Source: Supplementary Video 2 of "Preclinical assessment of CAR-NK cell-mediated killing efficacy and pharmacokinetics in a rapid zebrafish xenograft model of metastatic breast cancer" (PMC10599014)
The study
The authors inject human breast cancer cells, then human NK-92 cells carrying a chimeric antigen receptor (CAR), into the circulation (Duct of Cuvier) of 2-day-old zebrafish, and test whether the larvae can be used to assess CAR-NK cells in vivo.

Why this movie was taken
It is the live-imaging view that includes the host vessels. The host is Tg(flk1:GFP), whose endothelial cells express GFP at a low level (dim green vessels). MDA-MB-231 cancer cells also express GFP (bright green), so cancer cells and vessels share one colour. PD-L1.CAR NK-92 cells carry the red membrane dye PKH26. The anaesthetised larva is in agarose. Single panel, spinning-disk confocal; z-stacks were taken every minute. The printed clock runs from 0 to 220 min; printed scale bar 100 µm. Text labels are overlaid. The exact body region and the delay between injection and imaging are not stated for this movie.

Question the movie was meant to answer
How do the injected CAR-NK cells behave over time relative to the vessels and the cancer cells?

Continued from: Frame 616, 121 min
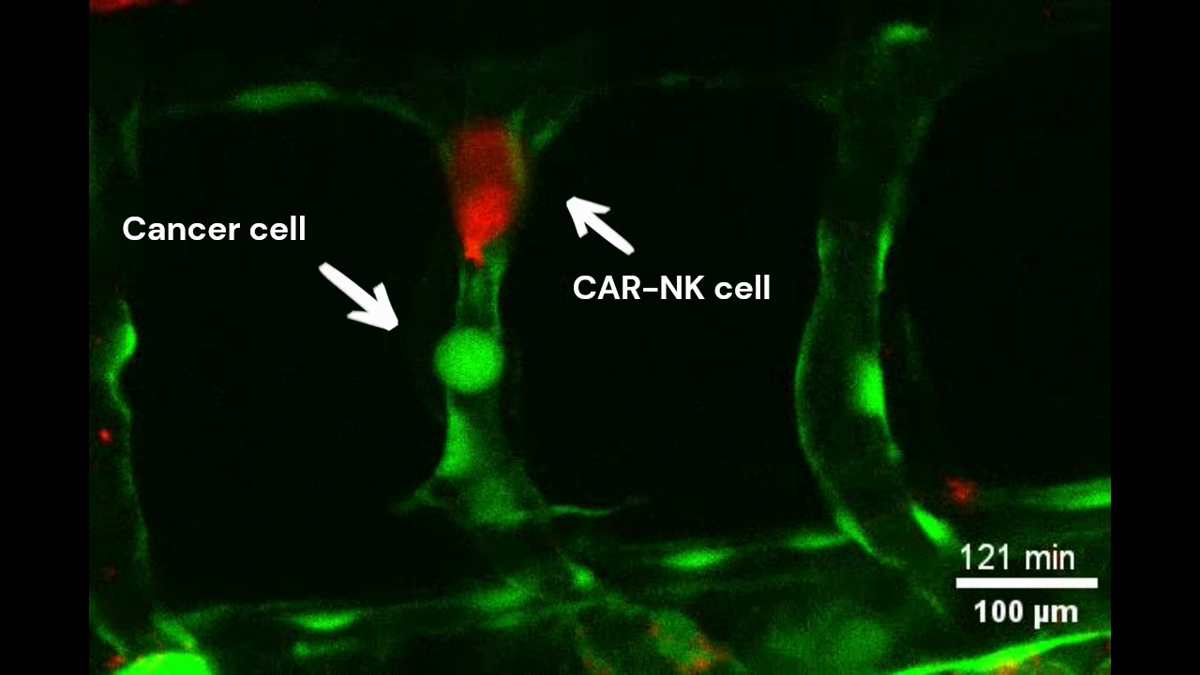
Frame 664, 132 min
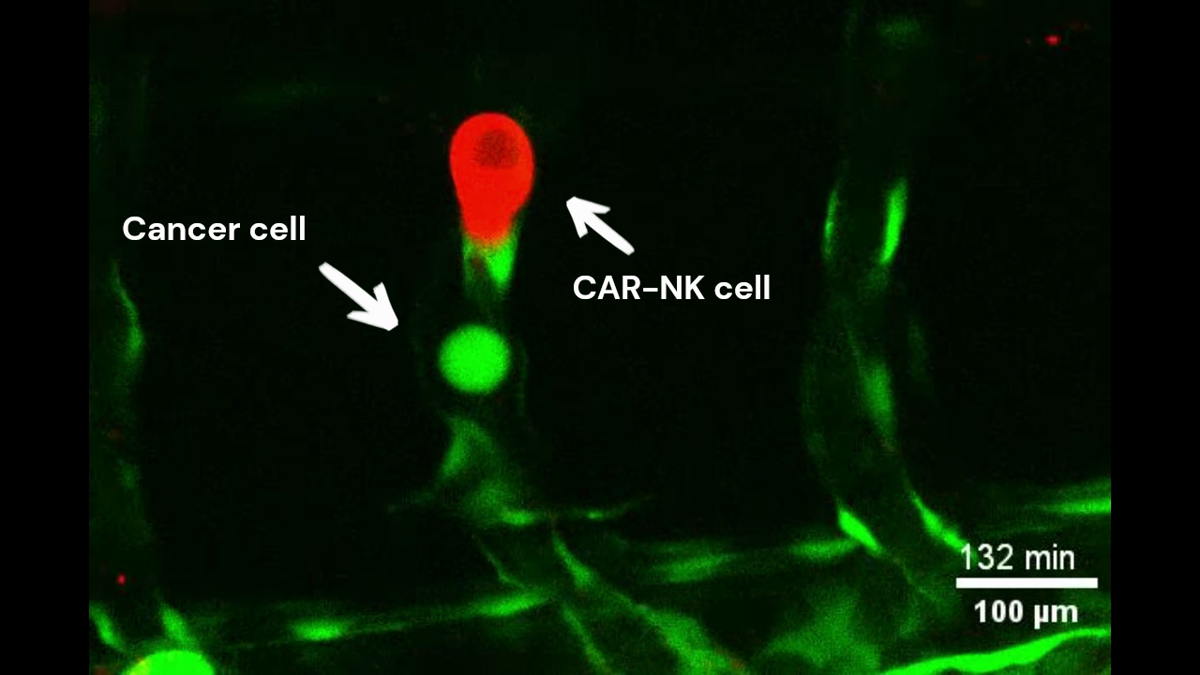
The CAR-NK cell remains stuck in the narrowing vessel for another 11 minutes, with no net advance toward the cancer cell. From 123 to 130 min its PKH26-rich tip stays beside the same endothelial bulge, which had only been out of plane at 121 min. Such a steady front suggests a mechanical jam or firm adhesion rather than productive crawling.

At 132 min the cell suddenly appears bright and pear-shaped, while other PKH26 signals disappear and the endothelium looks unchanged. A different depth in the PKH26 channel probably explains this, so I read neither dye gain nor true retraction into the faded tip. The view does show a round, dim region in the broad dorsal end, possibly the nucleus. In other migrating cells the stiff nucleus often limits passage through narrow gaps, and it may do so here.

The round MDA-MB-231 cell stays smooth, GFP-filled and separated from the CAR-NK cell, so there is still no visible contact or killing.

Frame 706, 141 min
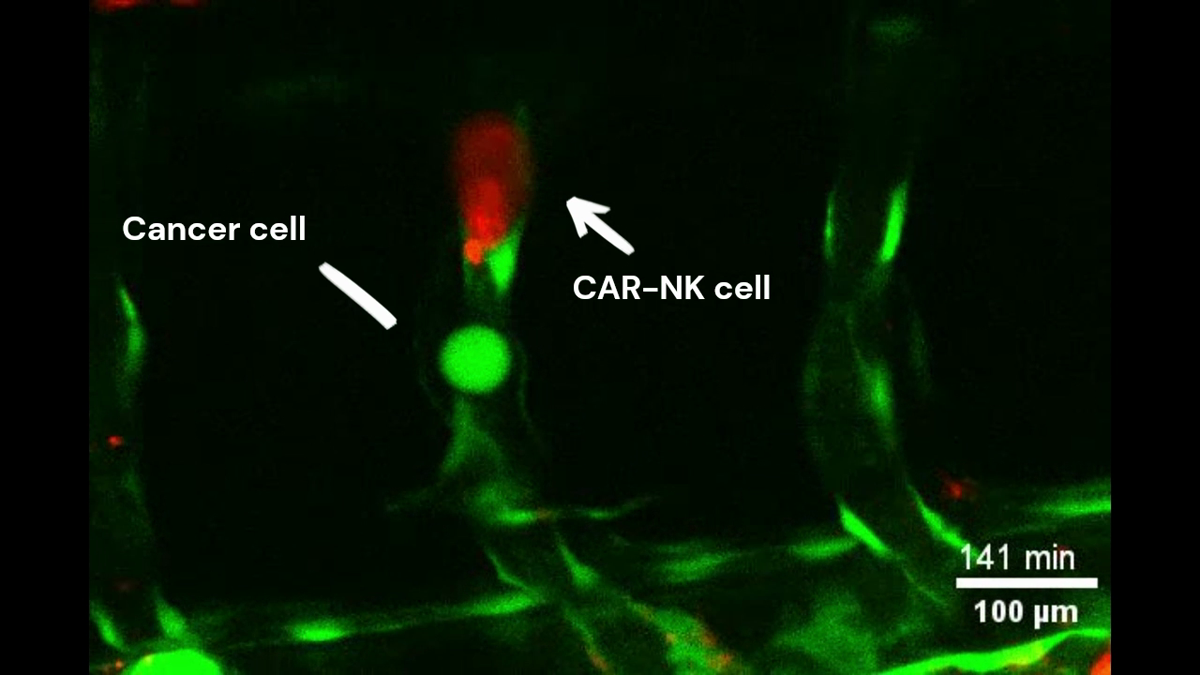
The CAR-NK cell stays jammed for another nine minutes, while its front makes only small movements beside the endothelial bulge. Its broad body holds position, and a small PKH26-rich knob at the ventral tip shifts slightly between 134 and 141 min, reaching furthest around 137 min without lasting gain. Weak actin-driven probing, a pressure-driven bleb or slight passive deformation could each produce this. The cell now lies mainly along one side of the bulge, so any way forward is probably the slit between bulge and opposite wall.

The bright, pear-shaped view returns at 139 and 140 min and is lost again at 141 min, supporting a switch of depth rather than dye gain or retraction. The dim region in the broad end is less distinct when that view returns, so calling it the nucleus, and blaming it for the jam, remains a guess.

The round MDA-MB-231 cell stays arrested, smooth and GFP-filled. A short stretch of vessel still separates it from the knob, so contact killing remains untested.

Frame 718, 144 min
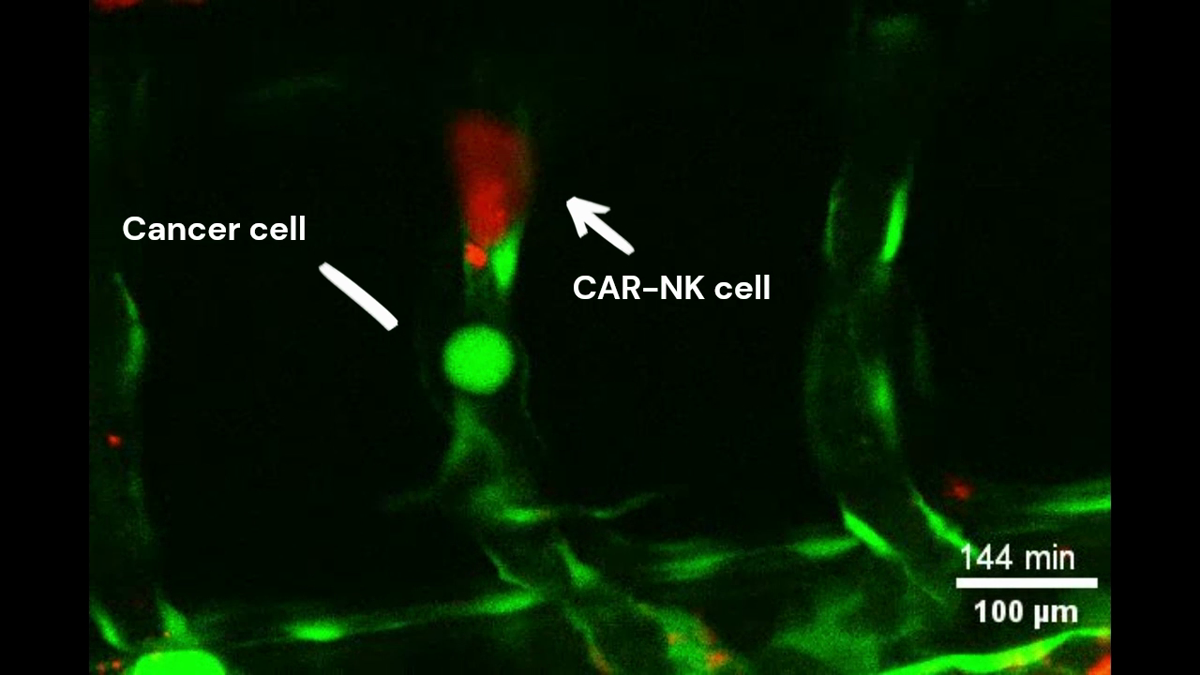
The CAR-NK cell stays jammed at the entrance to the narrow part of the intersegmental vessel, with no net advance in three minutes. A different depth at 142 min shows why it is held there: its broad body sits in the funnel of the dorsal junction, and its PKH26-rich tip points into a much thinner tube whose two endothelial walls lead to the cancer cell. The bright bulge is missing at this depth, so it probably narrows only part of the lumen, and my "slit" was too simple a picture of the way forward.

The ventral knob looks pointed at 143 min and rounder at 144 min, more distinct from the body, while the dorsal end looks slightly broader and flatter. Small cortical or pressure-driven shape changes could explain this; nothing shows the knob detaching.

The round MDA-MB-231 cell dims only in this other plane and is bright again by 143 min, so it has not lost GFP by leakage. It remains smooth and separated from the knob, with no visible contact or killing.

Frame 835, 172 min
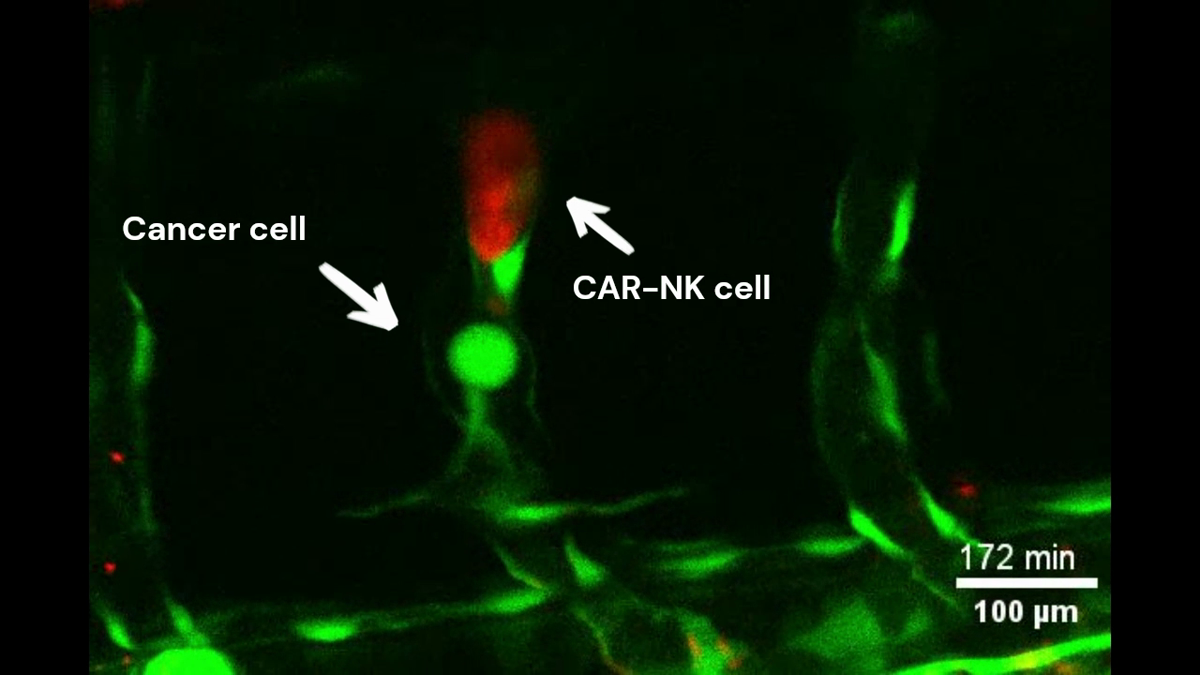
The CAR-NK cell stays jammed for another 28 minutes, but a piece of its membrane breaks away and passes the narrowing. From 144 to 168 min its PKH26-rich knob works slowly along the endothelial bulge, merging with the tapered front at 149 min and hanging by a thin neck around 153 to 158 min. At 169 min the neck has parted, leaving a small PKH26 spot clear of the smooth body end; by 170 min the spot has moved beyond the bulge, and it lies just short of the cancer cell through 172 min. Pressure or contraction probably pinched off a fragment that moved down the lumen, though a tether too thin to see cannot be excluded. The body's dorsal end barely moved, so the whole cell has not squeezed through.

The host vessel is also growing. Near its base, thin endothelial processes run along the body axis, and in unchanged focus one lengthens by about a third of the round cancer cell's width in this interval. Lymphatic precursors gather at the horizontal myoseptum at about this age (PMC8205915), so these could be such cells, or ordinary sprouts.

The round MDA-MB-231 cell stays smooth and GFP-filled. A small gap seems to remain, and a detached fragment would not amount to a killing synapse.

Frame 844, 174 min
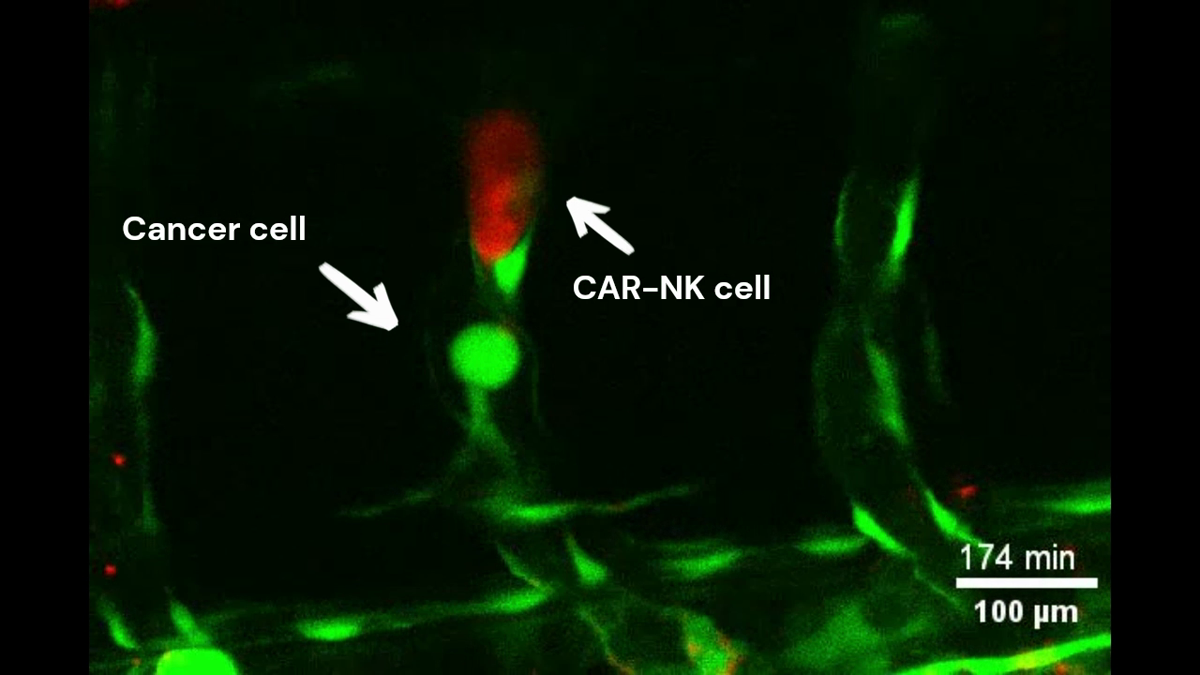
The small PKH26-labelled fragment beyond the narrowing reaches the edge of the round MDA-MB-231 cell, while the CAR-NK body stays jammed. The fragment is just short of the cancer cell at 172 and 173 min. By 174 min a faint PKH26 patch lies against the cancer cell's dorsal surface and the lumen behind it looks empty, with no visible link to the body. This shift, nearly half the cancer cell's width in a minute, supports a detached fragment moving down the vessel. A thin, dim tether could still escape detection. So short a move fits weak plasma flow past the plug better than free circulation.

The different plane at 173 min shows endothelium closely lining the CAR-NK body, consistent with a tight fit in the funnel.

This is the first apparent contact between CAR-NK material and this target, but one plane cannot prove touching. A fragment might carry CAR, though probably without the granule machinery to kill. The cancer cell stays round and GFP-filled.

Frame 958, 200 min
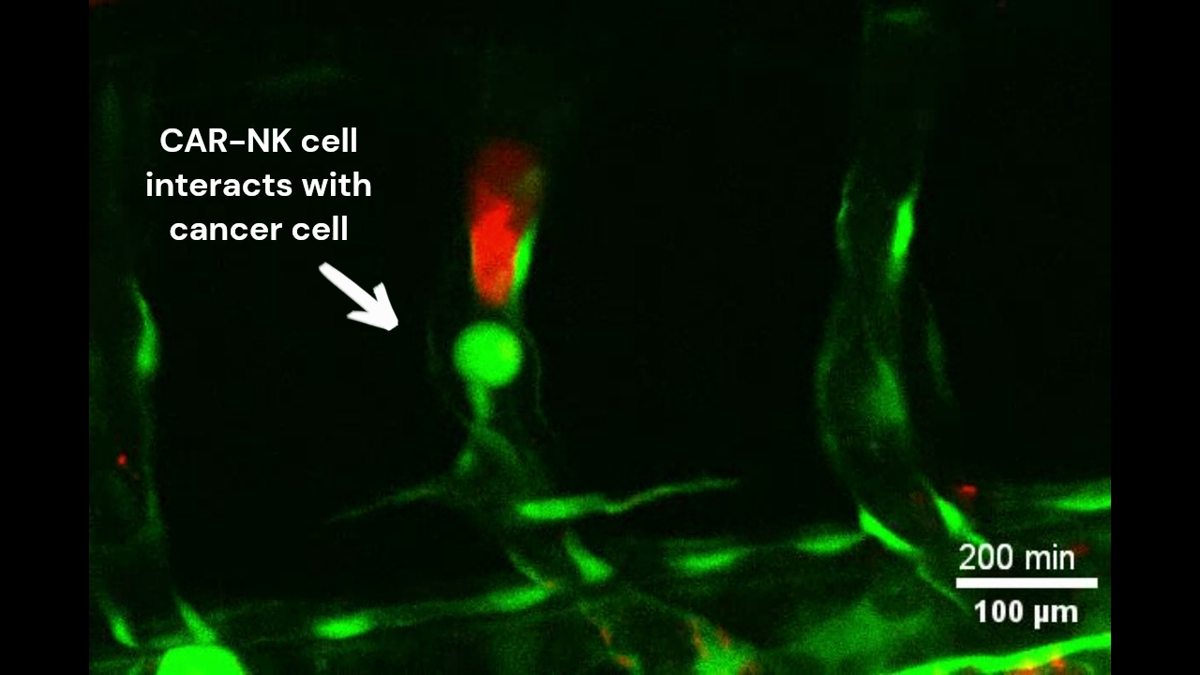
The CAR-NK cell gets past its jam and slides toward the round MDA-MB-231 cell. Its front is still held above the bright bulge at 183 min but lies beside it by 187 min, then creeps closer through 200 min. The dorsal end follows, so the whole body advances, slightly longer and slimmer, and the gap to the cancer cell shrinks from nearly one cancer-cell diameter to about a quarter. As it passes, the bulge flattens from a wedge into a thin strip along one wall, supporting a deformable endothelial cell body. Stalling, sudden yielding and then slow creep fit blood pressure pushing a soft cell through, though active squeezing could contribute.

The small PKH26 patch now overlaps the cancer cell's edge and persists there, so the fragment has probably adhered; uptake or simple overlap remains possible. The authors label this an interaction, but the main body still seems just short of contact. The cancer cell stays round, smooth and GFP-filled, so no killing is visible.

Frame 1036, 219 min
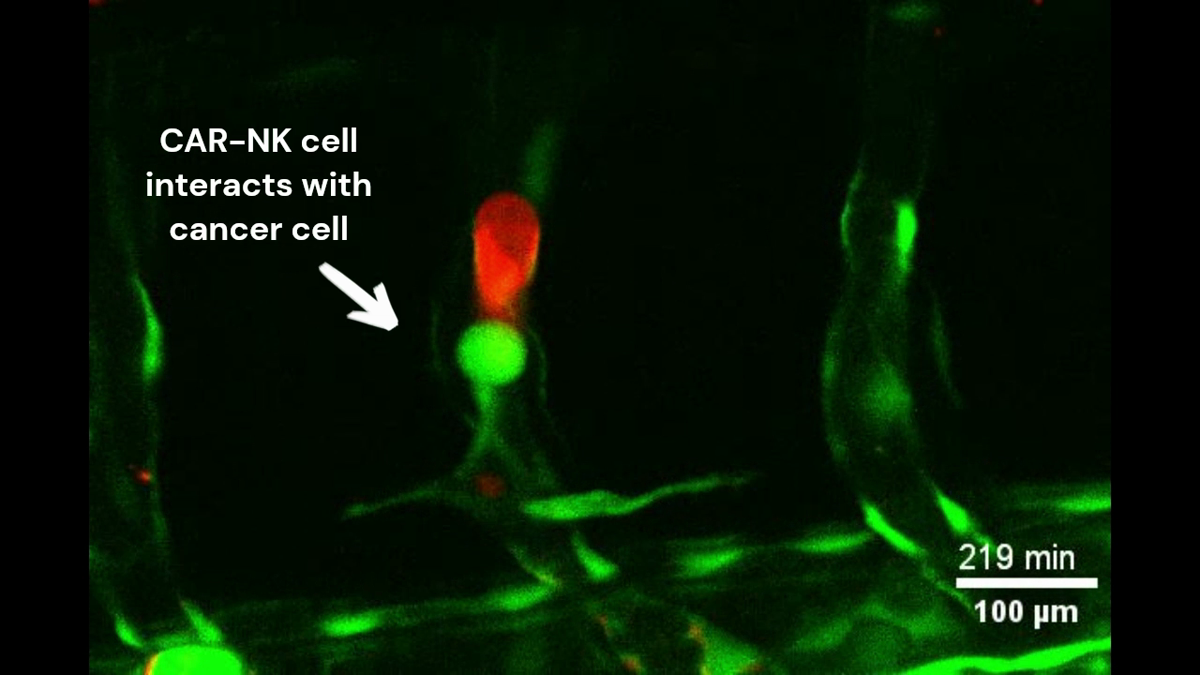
The CAR-NK cell reaches the round MDA-MB-231 cell and then extends over part of it. The gap nearly closes by 204 min and is gone by 206. The bright front then stops at the cancer cell, but a dimmer PKH26-labelled tongue continues along one side of it, overlapping about a fifth of the target at 206 min and more than half by 210. The dorsal end keeps closing up until about 210 min and then holds. This fits a soft body pressed from behind around an arrested cell; an active protrusion or adhesion could add to it, and overlap in this view does not prove that the membranes touch.

The PKH26-labelled fragment did not stay adhered, as I suggested earlier. As the tongue arrives it shifts from the cancer cell's dorsal to its ventral edge by 210 to 212 min, emerges just beyond it at 214, and moves down the lumen at roughly 0.4 cancer-cell widths per minute to the vessel base by 219. It slipped past, so the cancer cell leaves a passable gap with slow ventral flow.

After about 13 minutes of apparent contact, the cancer cell stays round and GFP-filled. In microwells, NK-92MI cells took hours to lyse a first breast cancer cell (PMC5562680), so this movie shows vascular transport and encounter, but neither a functional synapse nor killing.

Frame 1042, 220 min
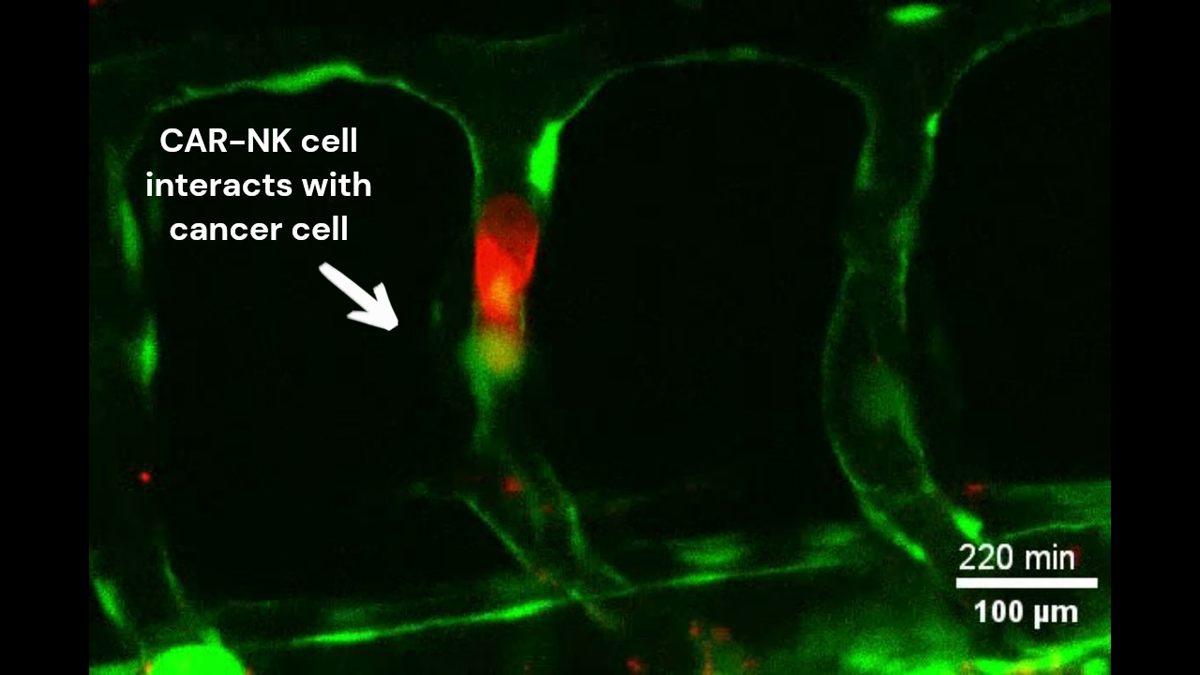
The CAR-NK cell stays pressed against the round MDA-MB-231 cell, and in this last minute neither visibly moves. The plane has shifted, bringing the dorsal junction and its endothelium into focus, so the cancer cell's sudden dimming is probably optical; it dimmed and recovered in the same way around 142, 173 and 216 min. With no later frame, early GFP leakage cannot be strictly excluded. In the companion movie, a lysed target lost nearly all its GFP within a minute, which is not what this cell shows.

The PKH26-labelled tongue over one side of the cancer cell joins the CAR-NK front at this depth too, as it did at 216 min. The CAR-NK cell therefore probably overlaps its target rather than meeting it only end to end. The small fragment is seen separately at the vessel base, so it does not explain this overlap, and its escape past the cancer cell stands. The overlap alone shows neither dye transfer nor a killing synapse.

The dim dorsal region persists in both planes, so it is probably a real internal feature, perhaps the nucleus, with PKH26-rich membrane toward the target. The movie ends with a durable encounter, reached mainly by vascular transport and confinement, but without visible killing.

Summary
Injected human cells share the host's narrow vessels, where blood flow moves them until a tight fit or adhesion holds them. For about 68 min the PKH26-labelled CAR-NK cell, or possibly a pair moving as one, stayed at the mouth of one intersegmental vessel, while other labelled cells paused near the next vessel and left within minutes. It entered the vessel at 69 min, was almost certainly the cell at the dorsal junction from 70 min, lay along the dorsal vessel at 83 min, and by 84 min was in the neighbouring vessel, which holds a round MDA-MB-231 cell. There it jammed for about 100 min where the junction narrows beside a GFP-bright endothelial bulge. A PKH26 fragment parted from it at 169 min, reached the cancer cell at 174 min and slipped past it by 214 min. The main body passed the bulge by 187 min, met the cancer cell by about 206 min, spread a PKH26-labelled tongue over part of it and stayed until 220 min. A new GFP-bright cell arrived at the next vessel's base at 92 min. A larger cancer cell slipped at 107 min and was gone at 108 without visible CAR-NK contact. The round one kept its size and GFP, with its dimming at 220 min probably due to a change of plane.

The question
The movie answers this partly. It clearly shows that CAR-NK material in the vessels can alternate long arrest with fast displacement (68 to 73 and 80 to 84 min), deform in a narrowing (84 to 183 min), then advance onto an arrested cancer cell (187 to 207 min) and stay for about 14 min (219 and 220 min). The fast steps suggest flow, and the slow one fits pressure, active squeezing or both. The movie does not show attraction to the target, CAR-specific adhesion, a functional synapse or killing. In the authors' companion movie a contacted target loses its GFP within a minute; nothing like that happens to the round cell here. The movie essentially follows one cell or pair, whose identity across its two fast moves is inferred, and contact is judged in changing planes.

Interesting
1. The CAR-NK cell stalled beside an endothelial bulge, then passed as the bulge flattened. Host endothelium may gate CAR-NK access. I am confident about the stall and moderately confident about the bulge's role. Slowing the heart and labelling nuclei and actin in both cells would separate pressure from squeezing, and show whether one cell or two was jammed.

2. A piece of CAR-NK membrane pinched off, overlapped the cancer cell for about 30 min without visible harm, then slipped past it and moved slowly to the vessel base. Dye on a target is therefore not proof of contact with a live CAR-NK cell, and an arrested cancer cell need not seal its vessel. I am fairly confident of the path; a second, cytoplasmic CAR-NK label would show whether the piece is only membrane.

3. The vessel holding the cancer cell grows thin endothelial processes along the body axis near its base. In unchanged focus one lengthens by almost two round-cancer-cell widths between about 115 and 210 min, and the opposite one also extends. They could be lymphatic precursors, which gather at the horizontal myoseptum at about this age (PMC8205915), ordinary sprouts, or a response to the arrested cell. The growth is clear, but the cause is a guess. Uninjected siblings, a lymphatic reporter and VEGF-receptor inhibition would help.

